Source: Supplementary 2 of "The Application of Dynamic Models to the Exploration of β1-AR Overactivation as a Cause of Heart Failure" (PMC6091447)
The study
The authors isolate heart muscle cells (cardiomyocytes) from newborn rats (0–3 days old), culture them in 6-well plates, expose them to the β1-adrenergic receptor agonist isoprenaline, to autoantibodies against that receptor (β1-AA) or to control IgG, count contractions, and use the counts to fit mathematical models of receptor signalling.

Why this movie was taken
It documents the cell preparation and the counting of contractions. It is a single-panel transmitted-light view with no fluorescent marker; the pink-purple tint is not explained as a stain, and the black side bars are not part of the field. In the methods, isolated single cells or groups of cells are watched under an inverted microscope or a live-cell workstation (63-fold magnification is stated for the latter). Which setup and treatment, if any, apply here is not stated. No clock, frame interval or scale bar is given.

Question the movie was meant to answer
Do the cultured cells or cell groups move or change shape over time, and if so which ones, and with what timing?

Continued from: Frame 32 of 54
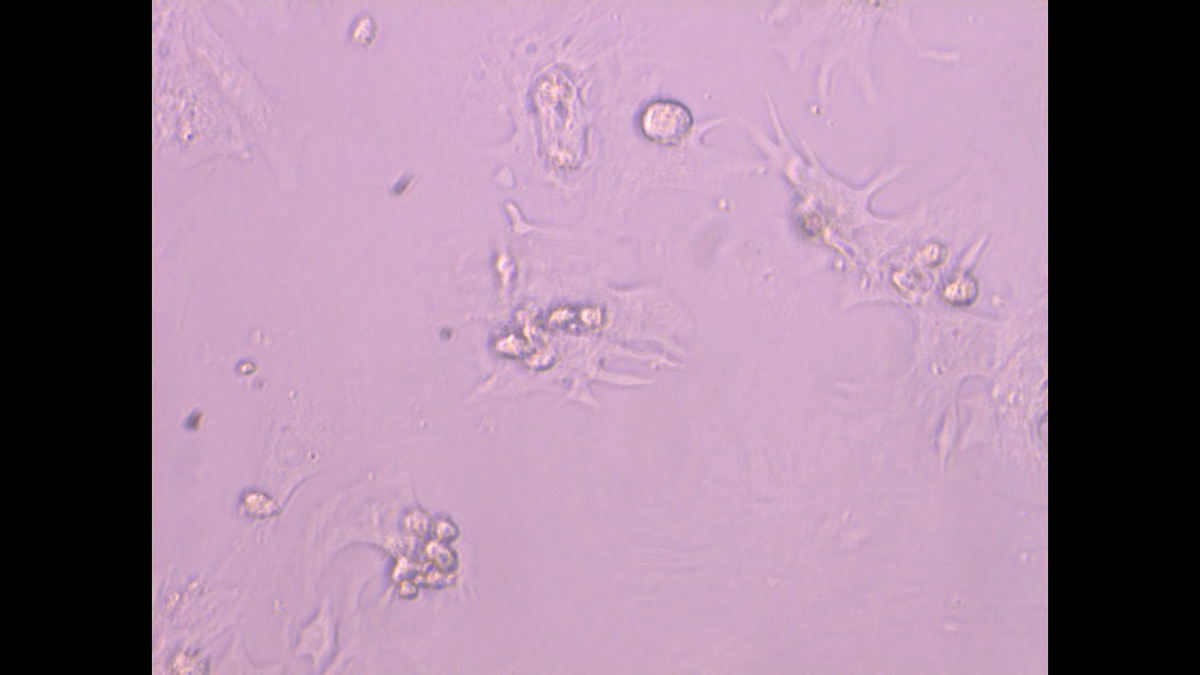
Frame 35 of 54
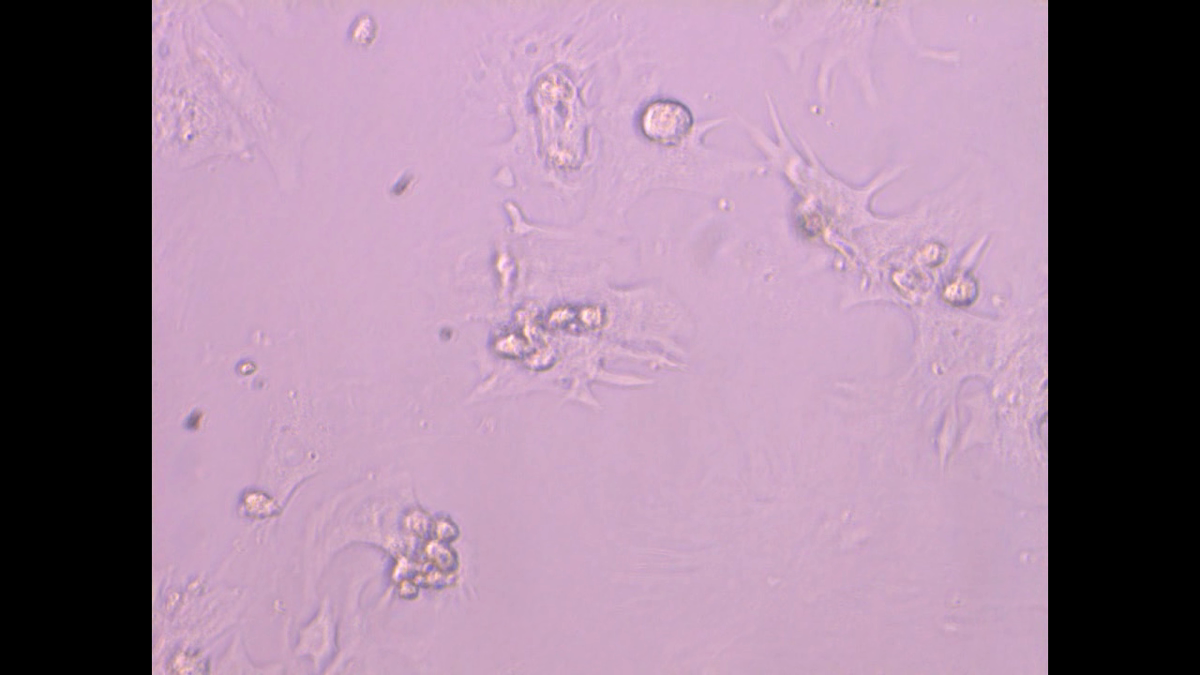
No cell visibly moves from frame 32 to frame 35. The central cluster keeps the drawn-in position it reached at frame 32, with its rounded cells and the spread cell's anchored process tips unchanged, and the branched group, large round cell and lower clump hold too.

This should not be read as a sustained contraction. In neonatal cardiomyocytes generally, a twitch decays within a fraction of a second as SERCA and sodium-calcium exchange clear calcium, and holding the shortened state would require calcium to stay high. The stillness is what the suspected five-frame sampling predicts, because no new position would be expected before about frame 37, so the cells may have relaxed and even beaten again unseen. The hold therefore neither supports nor weakens the case for beating, and it gives no contraction duration or β1-receptor effect. A return of the cluster away from the process tips at the next step would add another reversal.

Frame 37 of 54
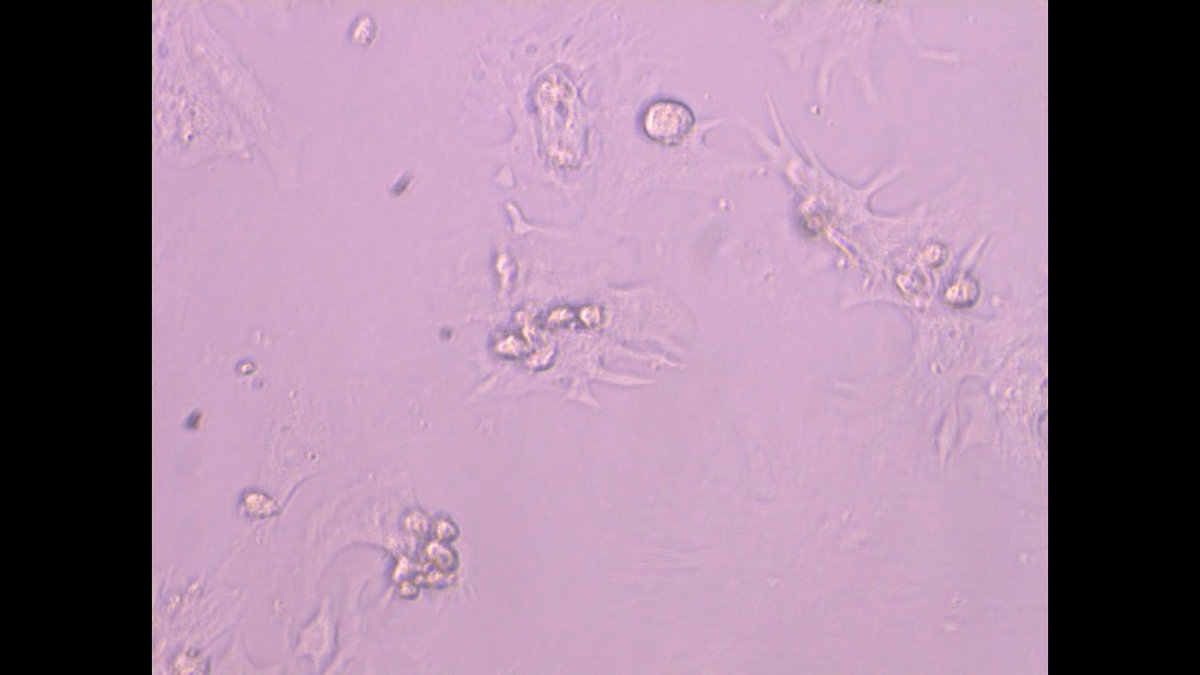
The central cluster and the branched group probably relax together. After holding through frame 35, by frame 37 the cluster's rounded cells sit slightly back from the spread cell's process tips, and the branched group's rounded cells and dark cell body shift outward, away from the centre of the field. The process tips and nearby small particles stay put, and the two groups move in opposite directions, so stage drift cannot explain it. Recoil of stretched attachments as calcium falls and cross-bridges detach would do this, reversing the frame 32 pulls in both islands.

The large round cell also edges toward its neighbouring process, opposite to the cluster. This weakens my frame 27 idea that the cluster simply drags it; it may be tied to the thin cytoplasm between it and the branched group, or shorten itself.

Another in-and-out pair strengthens the case for beating. The move again falls on the five-frame step, so matching phases in two islands may reflect coupling or coarse sampling, and no rate can be read.

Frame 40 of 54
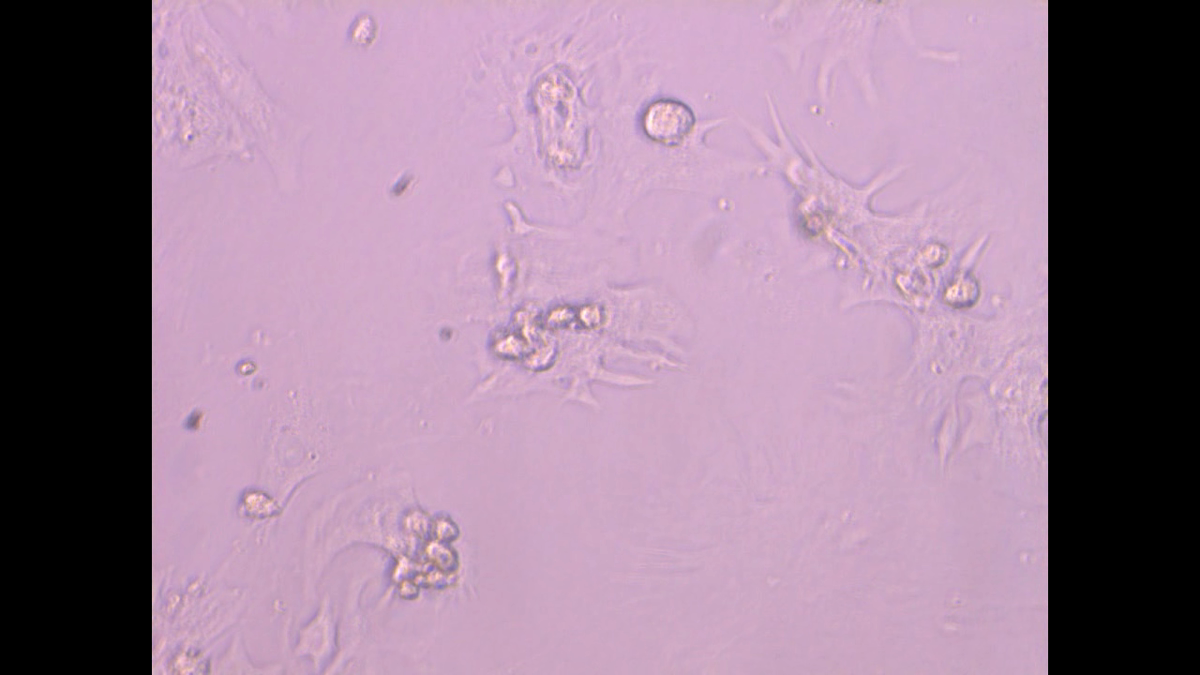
The cells show nothing new from frame 37 to frame 40, because one picture is repeated. The central cluster keeps the slightly drawn-back position of frame 37, the spread cell's process tips stay anchored, and the branched group, large round cell and lower clump match their outlines.

That posture is not a resting one for the cluster. Its rounded cells still sit most of the way toward the anchored tips, compared with where they lay at frame 27, so if frame 37 caught relaxation it caught an early part, with cross-bridges still attached and the attachments still under load. A twitch or a full recoil could have followed unrecorded. The repeat gives no resting time, beat rate or evidence of coupling between the islands. A further move back toward the frame 27 position would show that the relaxation was incomplete, whereas a renewed pull toward the tips would add another cycle.

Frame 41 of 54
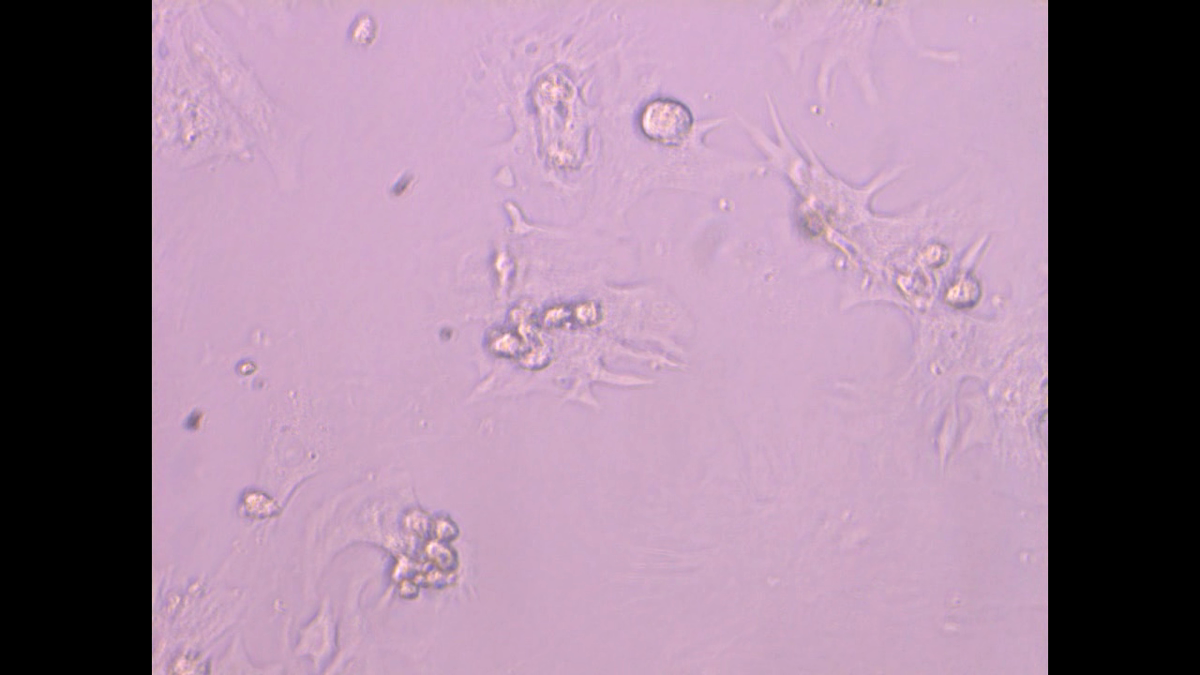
The central cluster probably relaxes further. Between frames 40 and 41, its rounded cells shift together away from the spread cell's process tips, which stay anchored as they did at frame 27, and they arrive almost exactly where they lay then. Return to the same place is what an elastic rest position predicts: if the spread cell is a cardiomyocyte, falling calcium would detach more cross-bridges and let stretched attachments draw the cell body back, carrying the rounded cells with it. Frame 37 may therefore have caught only partial relaxation, although an unseen contraction could have come in between.

The large round cell edges the same way, away from its fixed neighbouring process and opposite to its frame 37 movement. That reversal suggests elastic tethering or its own shortening, but cannot identify which. The branched group moves slightly further outward, the granular patch at the field edge shifts outward as it did at frame 27, and the lower clump stays nearly still, so the cluster is not moving with the whole field.

This new picture comes four frames after the last, not five, so the pictures are not spaced exactly evenly in the file. Intermediate positions are missing and no beat rate can be read.

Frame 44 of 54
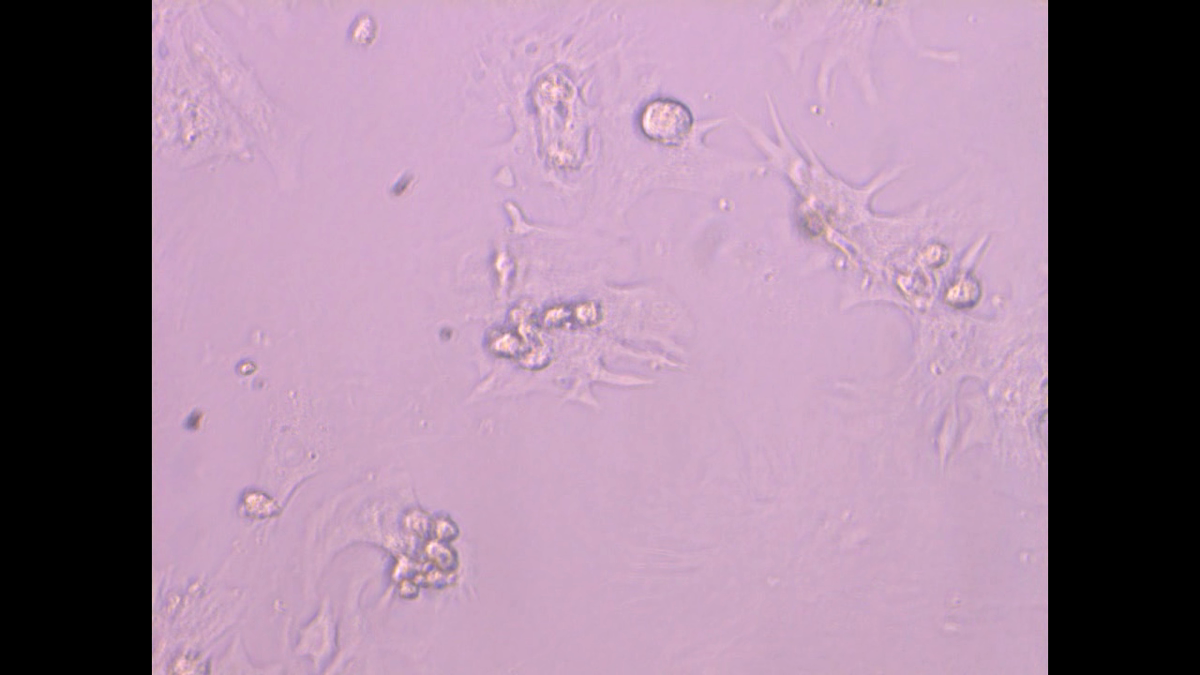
The cells show nothing new from frame 41 to frame 44, because one picture is repeated. The central cluster keeps its drawn-back position with the spread cell's process tips unmoved, and the large round cell, branched group and lower clump match as well. The posture agrees with the cluster's position at frame 27, so it may be close to its relaxed shape, but a twitch could be hidden and no pause or beat rate can be timed.

Faint ridges persist in the seemingly empty area between the central cluster and the branched group. They may be edges or folds of very flat cells, perhaps fibroblasts, so my early description of these islands as separated by bare dish may be too simple. In other cardiac cultures, fibroblasts can link cardiomyocytes mechanically and, through connexins, electrically. Over the pictures so far the ridges have scarcely moved while the cluster beside them shifted far more, so they carry no visible pull between the islands. Coupling remains a guess, and the ridges could instead be marks or deposits on the dish.

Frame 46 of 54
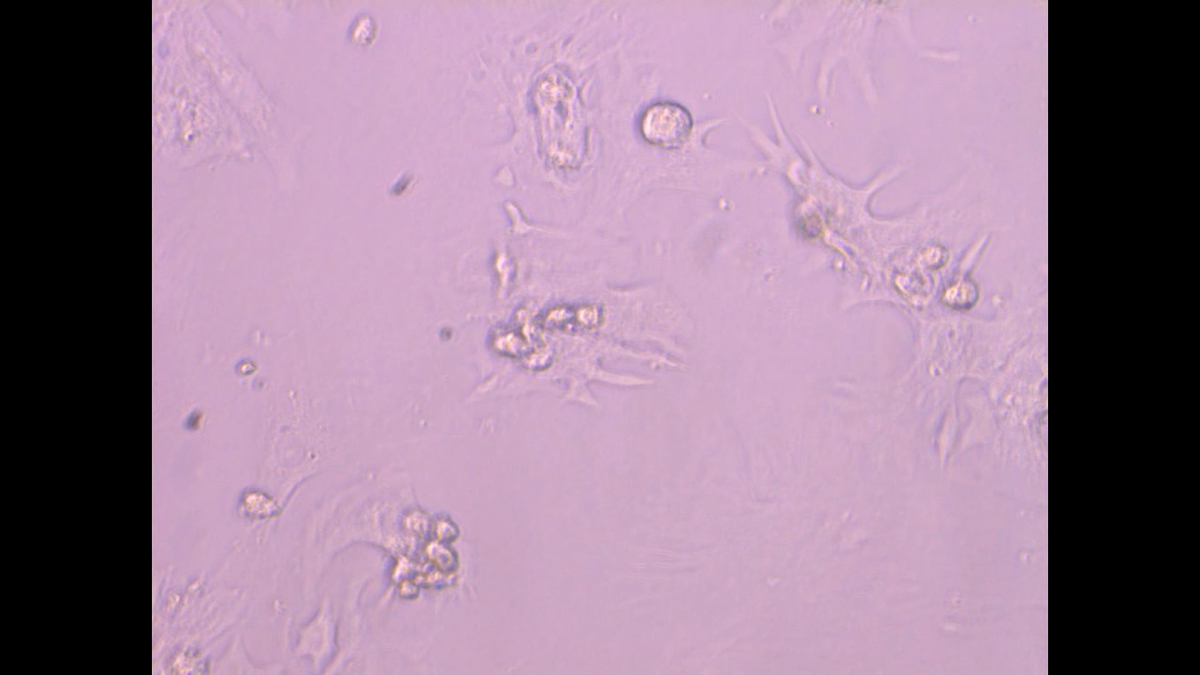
The central cluster probably contracts again, with the branched group and the large round cell pulled in too. The cluster's rounded cells move toward the spread cell's anchored process tips, reversing the frame 41 relaxation. Those at the far end travel further than the pair nearest the tips, so the clump is squeezed as well as carried. This is the opposite of the gradient I suggested at frame 32, so which part shortens most is unsettled.

The branched group's rounded cells and dark body shift inward, while the large round cell moves toward the thin cytoplasm between it and the cluster, with its neighbouring process fixed. The lower clump stays still, so this is not drift. Inward pulls from three sides fit calcium-driven shortening in flat cells linking these islands, which modestly favours the frame 44 idea of a connecting layer, but the faint ridges there do not clearly move. Independent beats caught together remain possible, and the sampling still gives no rate.

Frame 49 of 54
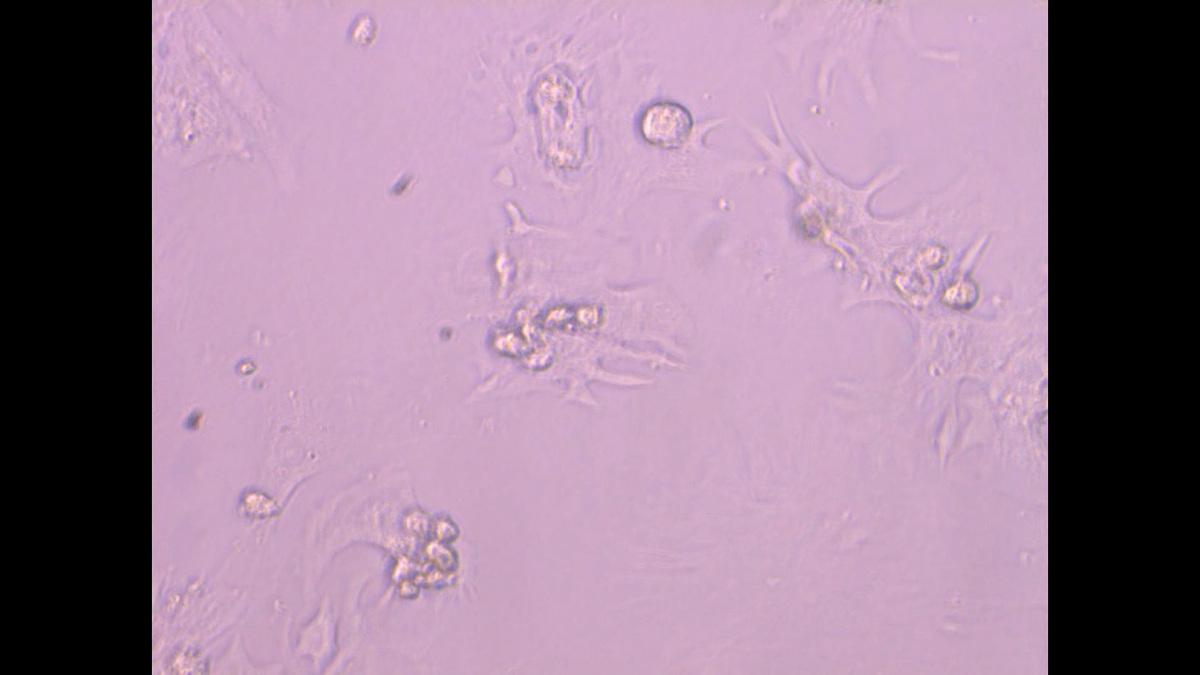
The cells show nothing new from frame 46 to frame 49, because one picture is repeated. The central cluster stays drawn in toward the spread cell's anchored process tips, and the branched group, the large round cell and the lower clump match their positions. The faint ridges between the groups match too, which is no test of whether a flat connecting layer pulls on the islands.

The repeat can be read neither as sustained shortening nor as steady traction, because a relaxation may fall before the next picture. Traction by fibroblasts, whose stress fibres generally keep tension for minutes rather than releasing it with each calcium transient, has to be judged from the separate pictures instead. Across those, the central cluster has gone in and come back to nearly the same place more than once, which fits cardiomyocyte beating better, but with the frame interval unknown, slow traction changes are not fully excluded. A return away from the tips would add another cycle, though still no beat rate.

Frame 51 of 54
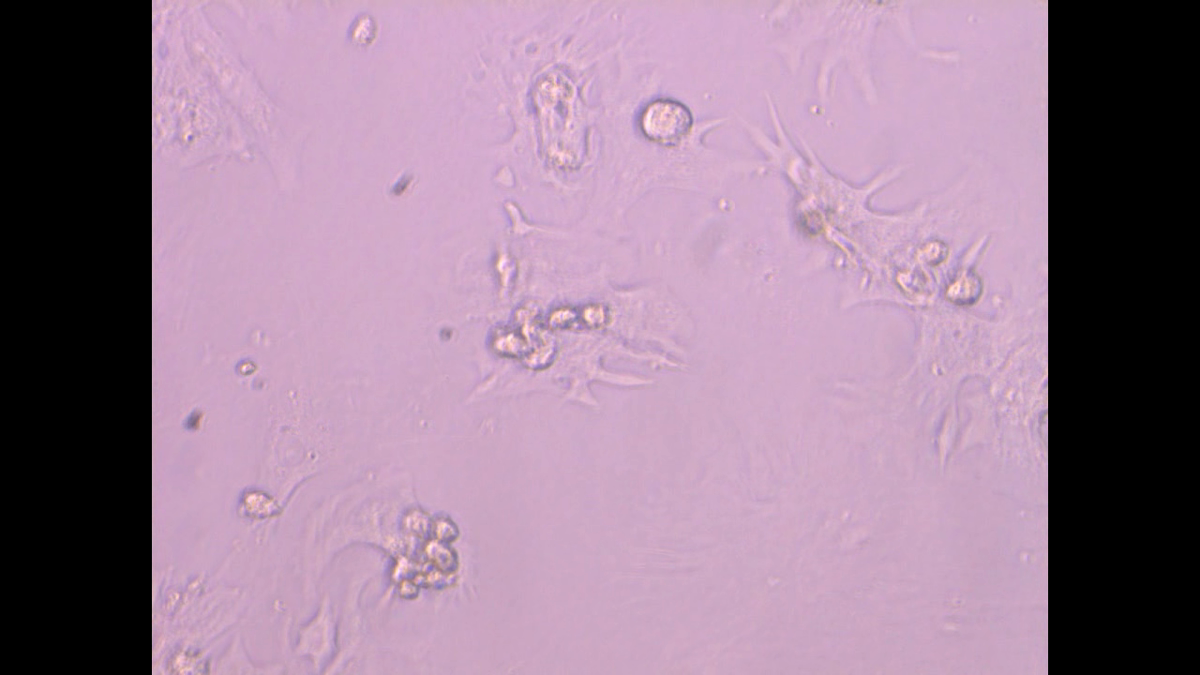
The cell groups move again at frame 51, but not as one simple relaxation. The branched group's rounded cells and dark body shift back outward, and the large round cell moves away from the thin cytoplasm between it and the cluster. Both reverse their frame 46 pulls, as expected if calcium falls, cross-bridges detach and stretched attachments recoil. The process tips, nearby particles and lower clump stay put, so this is not drift.

The central cluster does not return as I expected. Its paired rounded cells move further toward the anchored tips while the far end holds, so the clump squeezed at frame 46 lengthens again. The tip-bearing part of the spread cell may still be shortening, or the compressed cells may be springing apart. Either way, the cluster is not a rigid passenger.

This weakens the frame 46 idea that one connecting layer pulls all three together; loose coupling or independent rhythms fit better. Coarse sampling still prevents timing any beat.

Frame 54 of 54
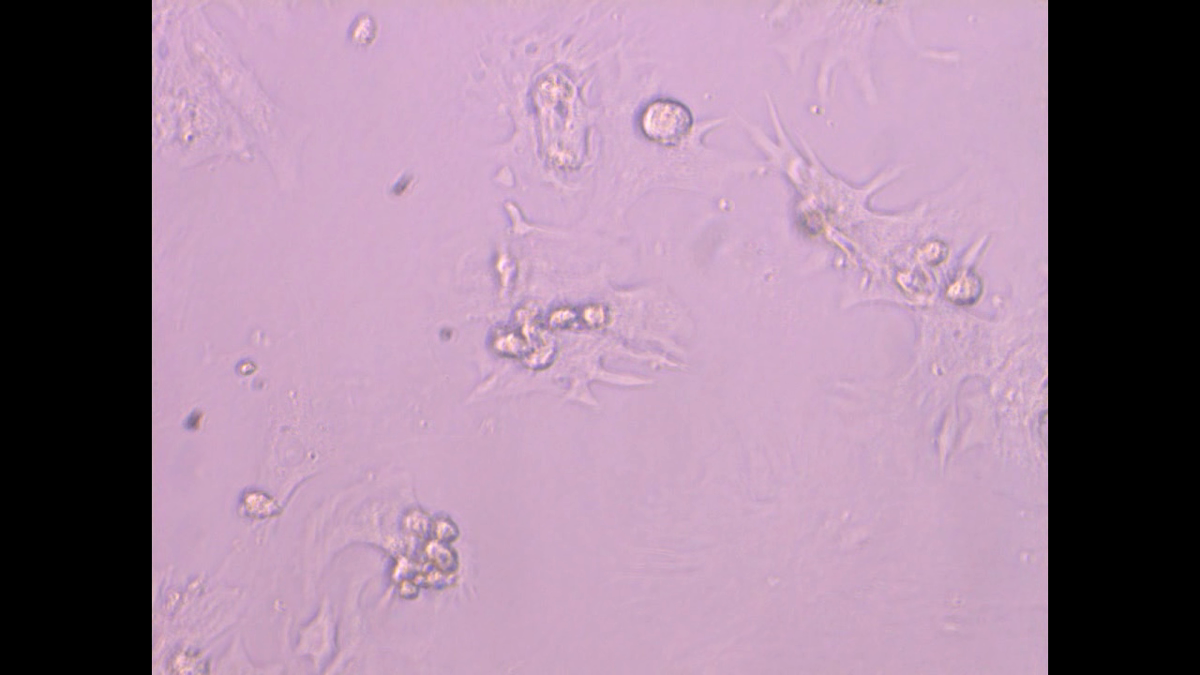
The cells show nothing new from frame 51 to the end, because the last picture is repeated. The central cluster keeps its paired rounded cells pulled toward the spread cell's anchored process tips, the branched group and large round cell keep their outward positions and the lower clump is unchanged. This cannot be timed as diastole or sustained shortening, and the movie ends before showing whether the cluster recoils.

Across the whole movie, the central cluster, the branched group with the flat sheet beside it, the large round cell and the granular patch at the field edge beyond the lower clump move out and back more than once, while the process tips, the lone tailed cell and several isolated cells stay put. Cardiomyocytes cycling calcium and shortening against their attachments best explain this, though these small movements are also open to slow traction changes. The lower clump moved clearly only at frames 17 and 22, with slight shifts at other steps, so whether it beats is doubtful. Electrical coupling, beat rate and any β1-receptor effect remain undetermined.

